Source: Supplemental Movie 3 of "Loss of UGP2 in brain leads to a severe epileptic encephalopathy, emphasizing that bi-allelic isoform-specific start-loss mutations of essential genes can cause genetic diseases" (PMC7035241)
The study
The authors investigate UGP2, an enzyme that makes UDP-glucose, in human cells and in zebrafish. Zebrafish have two homologs, ugp2a and ugp2b. Both were targeted with CRISPR-Cas9, giving lines with a 37 bp deletion in exon 2 of ugp2a and a 5 bp deletion in exon 2 of ugp2b.

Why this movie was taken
It is part of the behavioural description of the double mutant; a companion movie shows a wild-type larva. One double homozygous larva is filmed, probably at 4 days post-fertilization (the age given for the eye counts). The methods describe larvae in tricaine, mounted in low-melting agarose and imaged on a Leica SP5 with a 20x water-dipping lens. Single greyscale panel showing the head with both eyes; it looks like transmitted light, with no fluorescent marker visible. The line carries an slc1a2b:Citrine reporter. 45 frames; the printed labels run from 0 to 117 s and from 0 to 176 micron in Z, so focal depth changes along with time (about 2.7 s and 4 micron per frame). No scale bar.

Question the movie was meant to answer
What spontaneous movements, if any, do the eyes make during about 2 min?

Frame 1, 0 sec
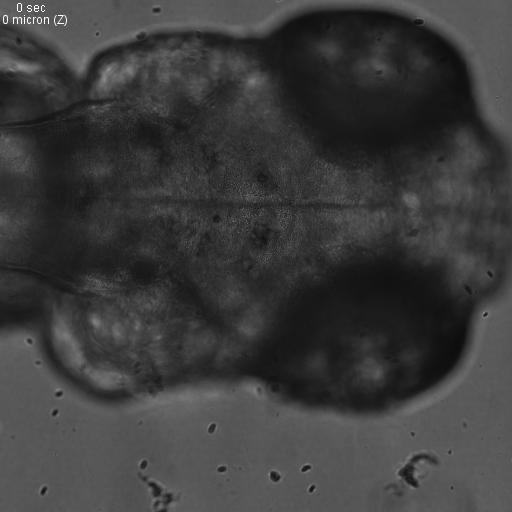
This double-mutant larva's oculomotor system links two eyes, six extraocular muscles per eye, and brainstem circuits. In larval zebrafish generally, oculomotor, trochlear and abducens motor neurons drive these muscles; hindbrain burst neurons trigger fast saccades, and an integrator holds each new gaze position. By about 4 days, unanaesthetised wild-type larvae typically make spontaneous conjugate saccades every several seconds to tens of seconds, rotating both eyes the same way.

UGP2 makes UDP-glucose, a precursor for glycogen, glycoproteins and proteoglycans. Losing both homologs could therefore affect neurons, glia or muscle, and the movie asks whether spontaneous eye movement persists. Tricaine, if still present, would also suppress it by blocking voltage-gated sodium channels.

The head is seen along its dorsoventral axis, snout opposite the trunk, with the brain's halves meeting at a straight midline and the probable ear regions bulging behind the eyes. Both eyes are formed and heavily pigmented, their melanin making them dark, and they sit roughly symmetrically with long axes near the body axis, so neither is obviously deviated. One frame cannot show whether they are still. Sampling every 2.7 s would catch a saccade only as a jump in position, and the changing focus will reshape eye outlines, so real rotation should shift an eye relative to the head.

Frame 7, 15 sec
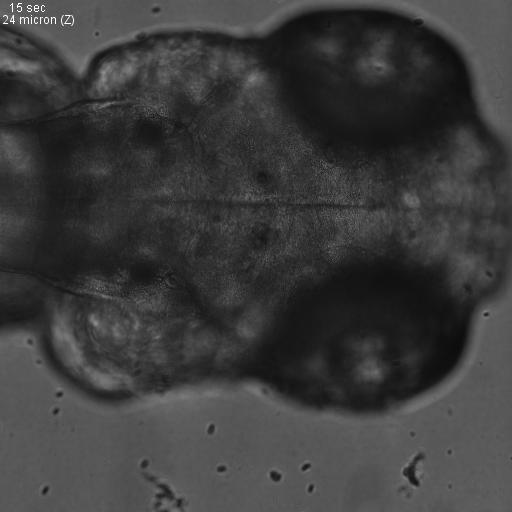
Neither eye makes a saccade or a slow drift in these 15 s. Each eye keeps its angle to the midline, and the bright central patches, probably light passing through the lens and pupil region, stay in place within the dark pigmented eye. They only become more distinct as focus moves 24 microns through the head, so this is not pupil or eye movement. The head and trunk are also still, so no body twitch is carrying the eyes along.

Steady gaze shows only that the opposing extraocular muscles are balanced, at whatever tension, either because the saccade burst neurons have not fired or because their commands are not reaching or contracting the muscle. Stable gaze near the middle says little about the integrator, since an eye at rest would sit there anyway. A wild-type larva can also pause this long between saccades, so the stillness does not yet separate a UGP2-loss defect from a normal pause or residual tricaine.

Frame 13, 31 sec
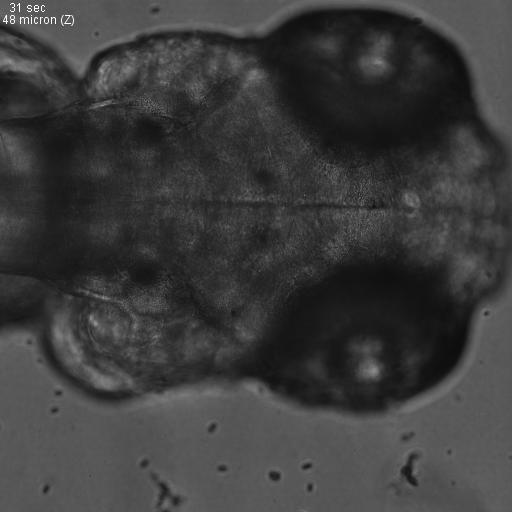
The larva still makes no visible eye movement, so the quiet spell now spans 31 s. Both eyes keep their angle to the brain midline at each sampled time, and the bright pupil-region patches only brighten and sharpen, almost in place, as focus goes 24 microns deeper.

A held saccade would probably have been seen. In other larval zebrafish work in the dark, the eyes drift back toward centre after a saccade with average time constants of about 1.8 to 3.8 s depending on direction [PMC5050213], so a large movement should leave an eye displaced at the next sample, 2.7 s later. That assumes a normal integrator; a small movement, or one that decayed faster because this mutant's integrator leaks more, would escape.

In older, unanaesthetised larvae with their eyes freed from agar, fixations average about 12 to 13 s [PMC8260785], so 31 s is long by that standard. It is not long for this preparation: the wild-type larva in the companion movie, filmed on the same time and depth schedule, had not moved its eyes by this point either. The silence is therefore still compatible with an ordinary pause, as well as with UGP2 loss or tricaine. The still head and trunk do not help to choose, because agarose restrains them.

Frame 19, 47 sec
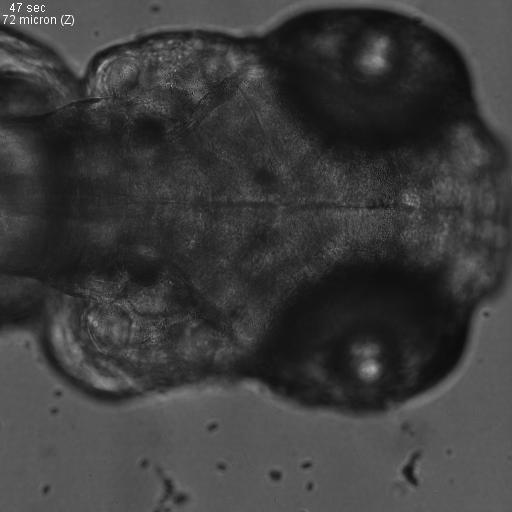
The mutant's eyes remain still for another 16 s, extending the quiet spell to 47 s. Both keep their angle to the brain midline, and the lens-region patches only sharpen as focus moves 24 microns deeper. Neither eye drifts alone, so there is no sign of one-sided muscle weakness, though equal weakness in both would look the same.

Rounded structures within the probable ear on one side become clear only now, while those opposite were already visible, so the head is probably mounted with a slight roll. The inner ear normally drives compensatory eye movements when the head turns. With the head fixed, that reflex has no changing input, so any movement would have to come mainly from spontaneous brainstem saccade activity, and none is seen.

The brain remains translucent rather than broadly opaque, which argues against gross tissue death as the cause. The wild-type larva of the companion movie made its first saccade at about 42 s, turning both eyes the same way, so the mutant has now been quiet slightly longer than the control's opening pause. That margin is too small to exclude an ordinary pause.

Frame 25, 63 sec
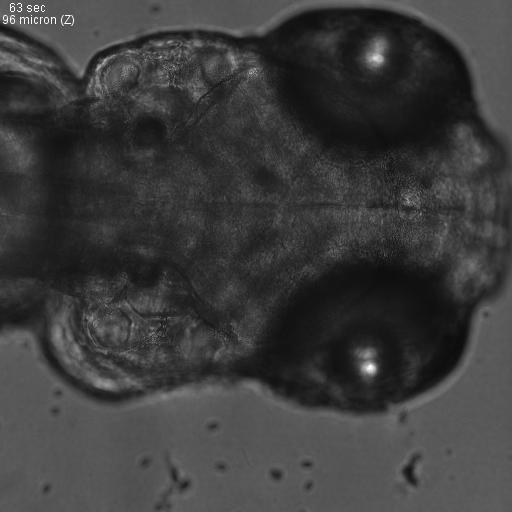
The mutant's oculomotor system produces no visible saccade or drift over another 16 s, so both eyes have now held their position for 63 s, about half the recording. Each eye keeps its angle to the midline, while deeper focus sharpens the lens-region patches and shifts one of them slightly outward, as it also does in the wild-type companion.

If this mutant's integrator were unusually leaky, an eye could flick and recentre between samples, although repeated saccades should still have left at least one sampled eye off-centre. The wild-type larva, sampled equally coarsely, had made two saccades by this time, at about 42 and 50 s, and the first left both eyes displaced in later samples. Sustained lack of saccadic drive, or failure to transmit it to the muscles, is therefore the simpler reading for the mutant.

The paired dark bodies beside the hindbrain, possibly otoliths, become more distinct with depth and stay in place, so the head is not turning either. The control's head was just as still while its eyes moved, so a still head by itself says nothing about anaesthesia. If both larvae were in the same tricaine, the drug alone does not explain the mutant's stillness, but equal depth of anaesthesia is not shown.

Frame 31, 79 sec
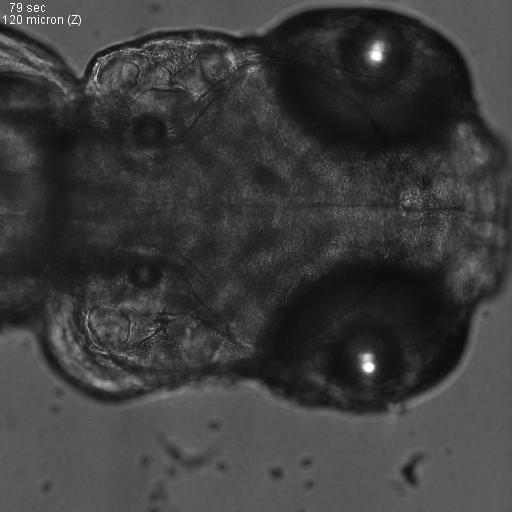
The mutant's oculomotor system stays silent for another 16 s, so neither eye has visibly moved in 79 s. Both keep their angle to the midline, and the lens-region patches only become more compact as focus deepens. The silence is now about twice the wild-type companion's opening pause of about 39 s, which strengthens the case for missing saccadic drive or failed transmission to the muscles. Deeper anaesthesia in this larva remains possible.

The ears now show what this larva could build. Each probable otolith sharpens into a round body, and beside it thin partitions separate rounded spaces, probably semicircular canal pillars between canal lumens, much as in the wild-type larva. In other zebrafish work, hyaluronan made from UDP-glucuronic acid, itself derived from UDP-glucose, is thought to help push out the projections that form these pillars, and mutants lacking the converting enzyme, Ugdh, have only small, rudimentary projections even at 6 days [PMC9458858]. If the identification is right, enough UDP-glucose was probably available during ear formation, perhaps from maternal product or residual activity. Eye stillness would then not simply reflect a broad failure of head development.

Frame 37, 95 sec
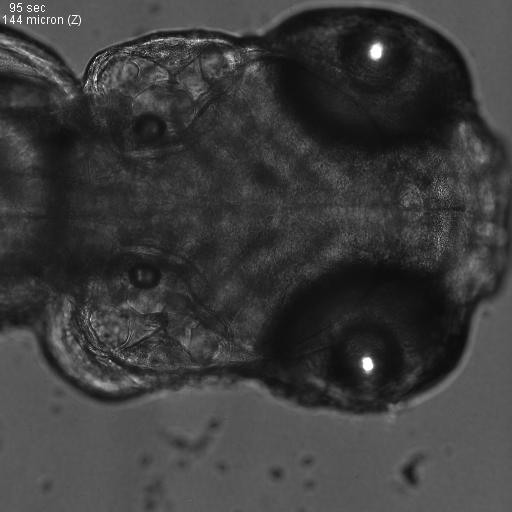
The mutant's oculomotor system stays silent for another 16 s, so no saccade or slow drift has been seen in 95 s. Each eye keeps its angle to the midline. The paired bright spots in each lens region merge into one almost in place as focus deepens, as they also do in the wild-type companion, which reflects optics rather than rotation.

That compact spot within a dark surround probably means each lens is clear enough to concentrate transmitted light, which argues against a dense cataract. Blocked optics are therefore an unlikely cause of the stillness, and in other larval zebrafish work spontaneous saccades continue even in darkness [PMC5050213]. This does not show that the retina works, but it keeps attention on the brainstem drive, the motor nerves and the muscles.

The probable otoliths sharpen without shifting, so the head is still too. Neither heartbeat nor blood flow can be followed here, so the tissue's translucency is only indirect evidence that the larva is healthy. By this time the wild-type larva had made a third saccade, at about 87 s, and its eyes then drifted back, so a shared dose of tricaine is a weaker explanation than UGP2 loss unless this mutant was more deeply anaesthetised or more sensitive to the drug.

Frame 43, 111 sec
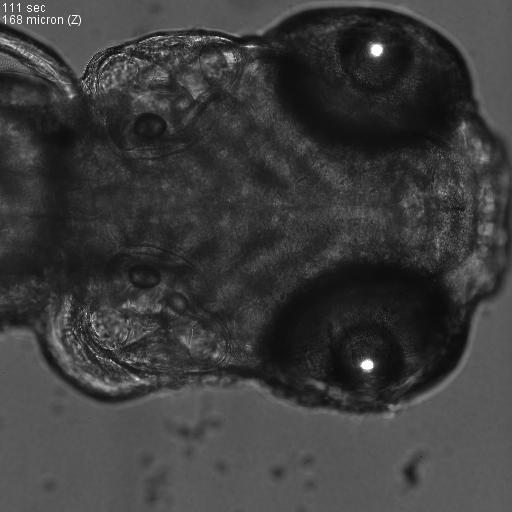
The mutant's oculomotor system stays silent for another 16 s, so neither eye has made a visible saccade or drift in 111 s, nearly the whole recording. The rounded lens borders now come into focus around their bright spots without the eyes turning against the midline.

In each ear, deeper focus reveals a second, smaller round body in front of and lateral to the large one, clearer on one side. This arrangement fits a utricular otolith beside the larger saccular otolith, though the identification is only probable. In other larval zebrafish work, eye rotation during tilt is present by 3 days and requires the anterior, utricular otolith [PMC2941499]. If this is that otolith, the gravity sensor has at least formed its mineralised mass, but whether its hair cells signal is untested because the head never tilts.

The stillness therefore persists beside eyes and ears with substantial structure, which favours a failure of function over absent organs. The wild-type companion's longest gaps between saccades were just under 40 s, so this silence is nearly three times as long. That makes an ordinary pause unlikely, though one larva of each genotype cannot prove that UGP2 loss is the cause.

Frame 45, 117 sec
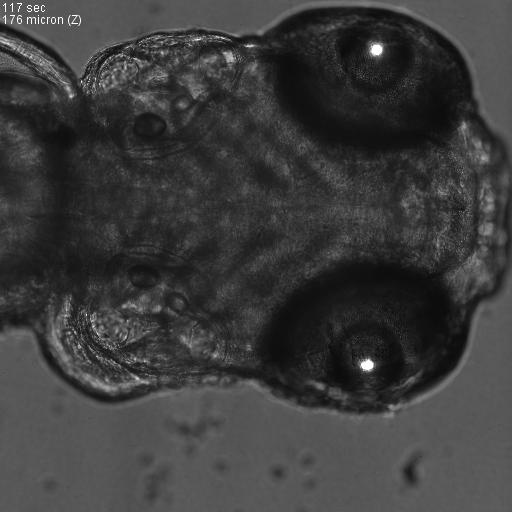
The mutant's oculomotor system stays silent through the last 6 s, so this larva made no visible spontaneous eye movement in 117 s. Each lens and its bright spot keep their place within the eye, and both eyes keep their angle to the midline.

The wild-type larva of the companion movie, sampled on the same schedule, made about four saccades in this time, the last at about 111 s, each turning both eyes the same way by a few degrees. The simplest reading is that in the mutant saccadic drive is absent or does not reach the muscles. UGP2 loss could plausibly do this by disturbing glycosylation or glycogen supply in neurons, glia or muscle, but nothing here shows which. Tricaine alone is a poor explanation if both larvae received the same dose; stronger anaesthesia or greater drug sensitivity in the mutant remains possible, and one mutant cannot show how consistent the effect is.

The large probable otoliths soften as focus passes them, while the smaller second body in each ear gains a sharper outline.

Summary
The oculomotor system turns each eye with six muscles. In larval zebrafish generally, hindbrain burst neurons trigger saccades and an integrator holds the new gaze for seconds. In this ugp2a/ugp2b double mutant, both eyes kept their angle to the brain midline from 0 to 117 s, with no visible saccade, drift or one-sided deviation. The head and trunk were equally still. The wild-type larva of the companion movie, on the same time and depth schedule, made about four saccades, at about 42, 50, 87 and 111 s, with its head still.

What changed in the mutant was focal depth. The paired light patches in each lens region strengthened by 63 s and merged into one compact spot by 95 s; the same happened in the wild type, so this was optics rather than rotation. One patch also crept slightly outward with depth, as in the control. Depth revealed formed organs: large probable otoliths with thin partitions beside them (79 to 95 s), then defined lens borders and a smaller second otolith in each ear (111 to 117 s).

The eyes are therefore present but not moving, probably because saccadic drive is absent or does not reach the muscles. UGP2 loss could disturb either step through glycosylation or glycogen, but the movie shows neither.

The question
This larva made no visible spontaneous eye movement in about 2 min. Neither eye turned by more than about 0.3 degrees between consecutive samples, whereas the control's saccades turned its eyes by roughly 2 to 7 degrees and were readily caught at the same sampling. A gradual change of about 2 degrees or less over the whole recording cannot be told from the changing focus, and small flicks that recentred within 2.7 s could escape.

The control was still for its first 39 s and again from about 50 to 87 s, so the mutant's stillness became telling only later; by the end it was about three times the control's longest gap. This supports a mutant effect and makes tricaine alone less likely if both larvae were treated alike. It does not prove that UGP2 loss is responsible: there is one larva of each genotype, and equal depth of anaesthesia and equal freedom of the eyes in agarose are not shown.

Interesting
1. The mutant's ears contain probable canal pillars and two otoliths each (95 and 117 s), and the pillars look much like the wild type's. Pillar growth needs hyaluronan in other zebrafish work, and ugdh mutants, which cannot make its precursor from UDP-glucose, form only rudimentary projections [PMC9458858]. Enough UDP-glucose was therefore probably available, from maternal product, residual activity or another enzyme. I am moderately sure of the structures, less of the cause. Test: measure UDP-glucose, stain hyaluronan, and examine maternal-zygotic mutants.

2. The wild-type larva held its head still while its eyes moved, so the mutant's still head is uninformative and the deficit could be oculomotor or general. The mutant could also be more sensitive to tricaine. Confidence in either is low. Test: wash out tricaine, free the eyes and tail, then record optokinetic, vestibulo-ocular and touch responses with blinded genotypes and several larvae; stimulating motor neurons directly would separate missing drive from failed transmission.

3. The eyes are heavily pigmented, but the dorsal head carries only a few small dark cells, seen at the shallowest focus (0 to 7 s). The wild-type companion also has only scattered dark cells there, somewhat larger and more irregular, so sparse head pigment is probably a feature of the shared background rather than of UGP2 loss. They could be melanophores or iridophores, which also block transmitted light. I am moderately sure of the pattern, unsure of the cell type. Test: image siblings in reflected light and genotype mitfa.

